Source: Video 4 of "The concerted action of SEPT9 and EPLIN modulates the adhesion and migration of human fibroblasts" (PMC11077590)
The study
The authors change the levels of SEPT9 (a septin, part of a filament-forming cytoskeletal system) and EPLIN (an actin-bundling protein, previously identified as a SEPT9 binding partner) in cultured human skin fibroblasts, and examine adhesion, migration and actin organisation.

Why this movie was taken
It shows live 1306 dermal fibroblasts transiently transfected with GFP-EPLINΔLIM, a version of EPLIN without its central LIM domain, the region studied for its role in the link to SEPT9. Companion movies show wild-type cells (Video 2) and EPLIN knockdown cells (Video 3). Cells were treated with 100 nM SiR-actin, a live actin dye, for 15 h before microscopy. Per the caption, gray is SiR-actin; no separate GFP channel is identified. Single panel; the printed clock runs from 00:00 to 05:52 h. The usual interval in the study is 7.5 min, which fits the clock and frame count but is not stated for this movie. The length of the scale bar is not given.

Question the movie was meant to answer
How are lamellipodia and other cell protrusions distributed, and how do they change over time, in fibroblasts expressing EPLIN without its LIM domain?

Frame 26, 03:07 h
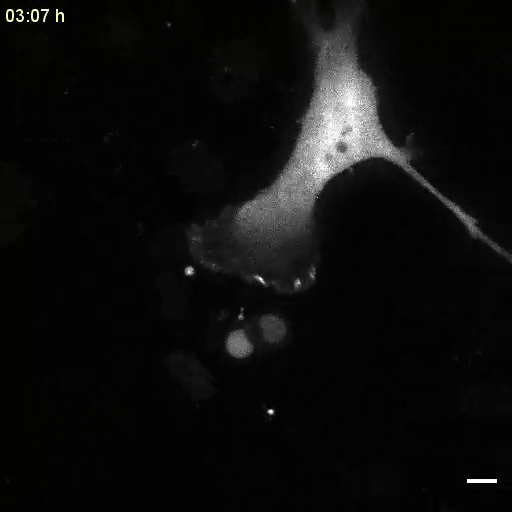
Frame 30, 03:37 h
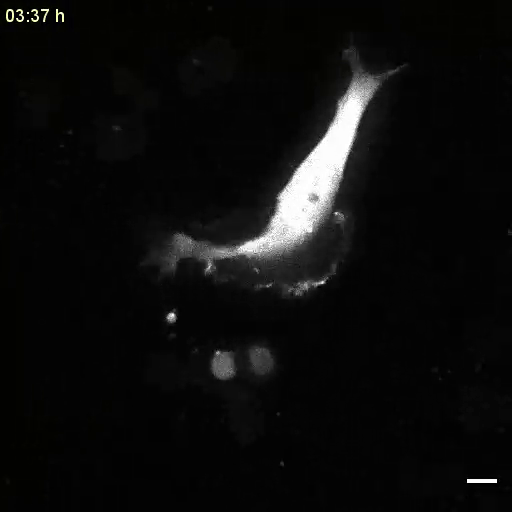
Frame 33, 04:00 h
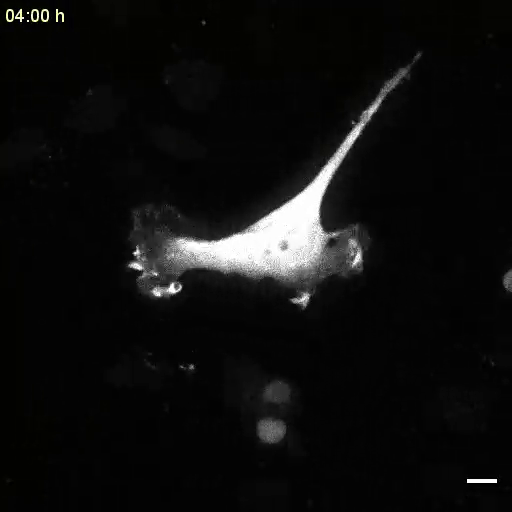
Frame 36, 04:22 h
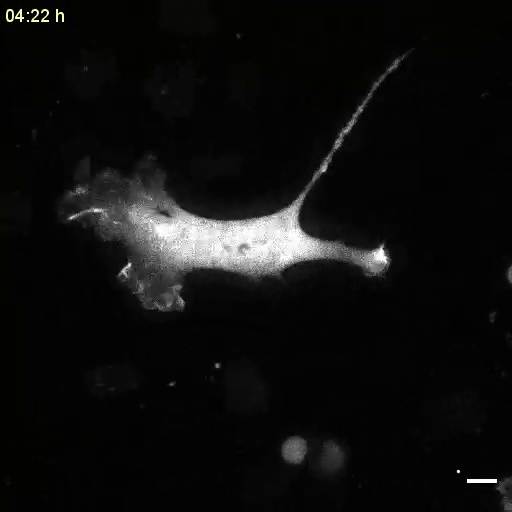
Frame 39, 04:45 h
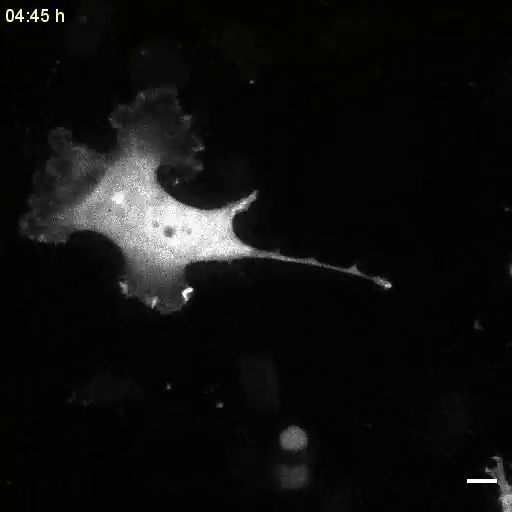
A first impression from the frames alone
The fibroblast may engulf an extracellular particle at its new front. Seen: a compact bright particle outside the cell, present from the start, lies next to the lower sheet at 03:07-03:15 and beneath the sideways-arm tip at 03:37-03:45. It is no longer distinguishable at 04:00, when actin-rich folds, one noted as ring-shaped, cover that arm. At 04:07 a compact bright spot of similar size lies inside the base of the arm, and a spot ahead of the nucleus is clear from 04:37 to 05:15, travelling with the body. Known: ruffles and actin cups can take up particles or fluid, and fibroblasts can phagocytose. Inference: the ruffling front may double as an uptake site. The particle could equally have floated off, and the spot could be a dense organelle, thick fold or GFP-EPLIN aggregate. Continuity through 03:52-04:07 is not established, and the spot is weak at 04:15-04:22.

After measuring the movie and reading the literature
Did a skin cell swallow a speck?
Once, in one moving skin cell, a bright speck vanished as the cell's ruffled edge arrived and a similar dot then appeared inside the cell, but nothing links the two across the gap and another speck vanished far from the cell, so swallowing is possible but not shown.

Whether a migrating fibroblast swallowed a speck cannot be decided from this movie: there is one candidate event in one cell, and the tests that would decide it (depth, a membrane marker, separate GFP and SiR channels, frames between 03:52 and 04:07) cannot be run.

What is seen: a compact body 7-8 pixels wide is followed in all 32 frames to 03:52, still about 40 pixels from the cell, so it was free later than the first reader thought. At 04:00 it is gone and the arm bears bright folds, one a small ring, the nearest about 25 pixels from the last position. At 04:07 a bright spot lies in the base of that arm. It is weak or lost for three frames, then clear, and its distance to the nucleolus falls from 110 to 32 pixels by 05:15. Fibroblasts are known to form large vesicles from ruffles that then move toward the nucleus (PMC4689489).

What is untested is the link. The spot first appears 79 pixels from the last speck position, with no intermediate, and the implied speed is several times the spot's later approach.

Two controls weaken uptake. The one other speck whose loss was measured vanished between frames 29 and 30, more than 130 pixels from this cell, and the two specks move independently. And artificial spots inserted in the cell were recovered at 90-98% in frames 12-26, where no compact spot was found, but at 0-10% in frames 29-33, when up to a third of the cell was saturated. A body present then could have been missed.

Some measurements cut the other way. The thin arm was not saturated at 04:00 and shows no spot where one lies at 04:07, so a hidden body must have moved or formed there within one interval. The timing and place also fit uptake.

The source paper does not mention uptake. One fixed image, Fig S5G, shows fibroblasts expressing this EPLIN version with bright internal clumps in GFP and actin, and another bright spot appears in this cell at frame 48. That the spot is such a clump is inference. Most other figures were not opened.

No similar event was seen in sampled frames of the other movies (0 of 3); in Video 2 a bright body touched a wild-type cell and came away.

I put two unrelated objects at about 60%, uptake at about 30%, and a speck carried on the surface at about 10%. The original z-stack for 03:52-04:15 would decide. Even if real, uptake by a fibroblast is established biology, and nothing here ties it to EPLIN.

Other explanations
1. Particle engulfed by the ruffling arm (about 30%; 1 candidate event). For: particle last seen one frame before a ring-like fold stands about 25 px away; spot appears within 15 min in the same arm, similar in width (7.7 then 9.7 px), and nears the nucleus, as macropinosomes do (PMC4689489). Against: 79 px gap with no linking frame, a jump several times faster than later motion, clipped brightness, weak spot identity in frames 35-37, no z or membrane label, and loss of another particle without this cell.
2. Particle stuck on or under the cell and carried along (about 10%). For: a later hollow speck moves alongside the cell at frames 47-52 and sits in a small ruffle at frame 51 without clearly entering. Methods give 6-10-layer z-stacks; projection is not stated for this movie. Against: the same 79 px gap applies.
3. Splicing or camera artefact: rejected; the clock is continuous and the spot is seen in nine frames.

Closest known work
PMC4689489 (opened, selected passages): live mouse fibroblasts form macropinosomes from PDGF-induced ruffles, and these migrate toward the nucleus. Same: fibroblast ruffle closure then inward motion. Differs: fluid uptake, stimulated, about 20 s imaging, membrane marker, no EPLIN. What would be left as new is only a single unproven particle event in a human EPLIN-deltaLIM cell.
Not opened, abstracts only: PMC5481797 (circular dorsal ruffles close in macropinocytosis); PMC5712531 (fibroblasts long known to engulf apoptotic cells); PMC7262594 (lamellipodial phagocytosis in fly macrophages).
One search for EPLIN with uptake found no such paper.

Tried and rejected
Background registration to separate stage drift from particle motion: correlations 0.55-0.86 with small shifts, likely biased by compression blocks, not used. First automatic spot track wandered off after frame 36; replaced by hand-seeded positions. Brightness matching: impossible because of clipping. A third long-lived speck also faded in frames 20-21, but its distance from cells was not measured, so it is not counted. After frame 30 the region of the lost lower speck reads up to 131; the grey round bodies have moved close by, so only frame 30 is used for its loss. Linking the internal spot to the hollow speck outside at frame 47 as expulsion: no continuity, not claimed.

